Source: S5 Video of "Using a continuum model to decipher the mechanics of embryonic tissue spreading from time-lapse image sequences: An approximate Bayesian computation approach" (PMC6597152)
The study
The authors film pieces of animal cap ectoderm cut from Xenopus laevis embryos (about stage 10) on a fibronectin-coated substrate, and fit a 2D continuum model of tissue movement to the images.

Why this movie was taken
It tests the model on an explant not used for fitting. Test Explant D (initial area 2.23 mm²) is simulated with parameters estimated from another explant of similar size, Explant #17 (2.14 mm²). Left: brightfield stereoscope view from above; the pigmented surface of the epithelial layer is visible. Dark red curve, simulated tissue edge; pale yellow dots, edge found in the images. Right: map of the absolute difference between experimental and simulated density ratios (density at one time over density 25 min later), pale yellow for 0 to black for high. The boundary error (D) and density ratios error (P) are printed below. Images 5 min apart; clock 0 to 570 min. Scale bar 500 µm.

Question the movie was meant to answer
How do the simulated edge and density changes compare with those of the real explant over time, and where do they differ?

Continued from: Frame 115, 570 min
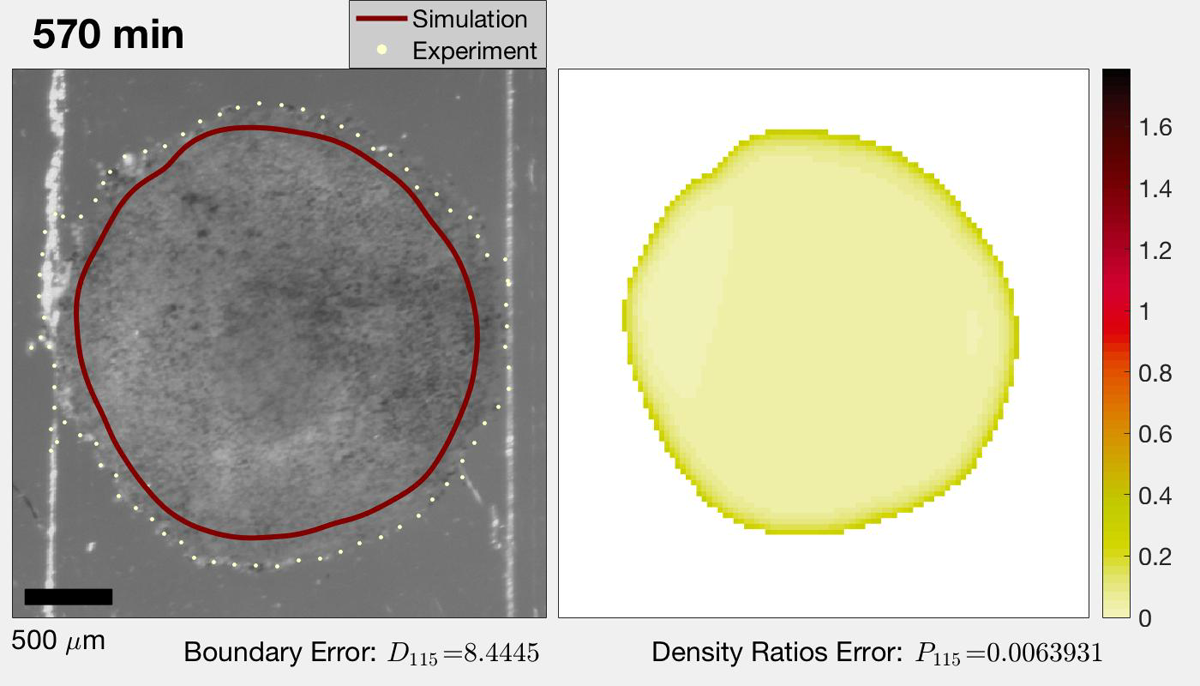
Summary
This animal cap ectoderm spreads as one cohesive sheet. In other work deep cells intercalate and thin the tissue while the epithelium flattens (PMC4865533), and animal cap cells adhere to fibronectin (PMC2871791). Intercalation, traction and junctional tension are not resolved here.

The whole sheet expands from the start, its interior stretching by about 8-9% of area per hour while the simulation first springs ahead. From about 100 to 225 min this slows to 6-7%, and spreading is lopsided: the paler flank leads the model and the densely pigmented flank moves at only 0.1-0.2 µm/min inside. From about 225-300 min the pigmented flank accelerates, reaching 0.5-0.6 µm/min, and by 350 min the interior stretches at about 10% per hour, a pace it roughly keeps. A thin fringe then passes the model around the margin. The measured top-to-bottom span grew from about 1.75 to 2.7 mm over 570 min. Pigment became paler and more evenly spread without visible tearing, as expected if an intact epithelium is stretched, although pigment also depends on depth and apical area.

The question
Partly answered. The simulation matches overall extent fairly well to about 290 min, but not shape: leads and lags offset each other. After its first hour the simulated span grows steadily by about 1 µm/min and reaches about 2.35 mm; it does not slow, but misses the tissue's faster phase. Boundary error goes from 2.2 at 150 min to 8.4. Its exact course is unreliable: detection changes abruptly between 295 and 300 min with a drop in illumination, places the upper shoulder inside visible tissue until about 530 min, and catches the scratch from 385 min. Another simulation of this same explant with a different parameter set (S6 Video) does worse, ending at 16.4, so the choice of parameters matters.

Density error rises only from 0.0038 to 0.0064, greatest at the rim; the interior difference stays near 0.02-0.03. This is a weak test. The real interior later stretches at about 10% per hour while simulated area grows at about 5-6%, yet over 25 min that differs by only about 0.02, within one step of the map's scale. The outer fringe is unscored.

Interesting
1. Expansion slows and then speeds up: the interior rate falls from about 9% to 6-7% per hour and rises to 10-11%. Two other explants in companion movies (S3 and S4) are also slowest around 200-275 min and faster later, which suggests a shared developmental or culture timing. Fairly sure of the time course, since it comes from pigment texture and not from the detected edge; unsure of the cause. Test by cutting explants at staggered stages, with sections for intercalation and traction force microscopy.

2. A thin, pale fringe extends beyond the densely pigmented tissue, clearest at 445-570 min. It may be deep cells spreading ahead of the epithelium. Fairly sure the fringe is real, unsure of its identity. Test with membrane-labelled deep cells and confocal sections, or by blocking integrin-fibronectin binding.

3. The margin fills some notches faster than the model: the lower one, about 60 µm deep, is gone within about 2 h while the simulation keeps about 45 µm there at 445 min. Marginal tension, perhaps an actomyosin cable, or crawling into gaps could do this. Confident about that notch, less about general smoothing, and not about the cause. Test by cutting defined notches, imaging F-actin and myosin, and inhibiting contractility or protrusion separately.

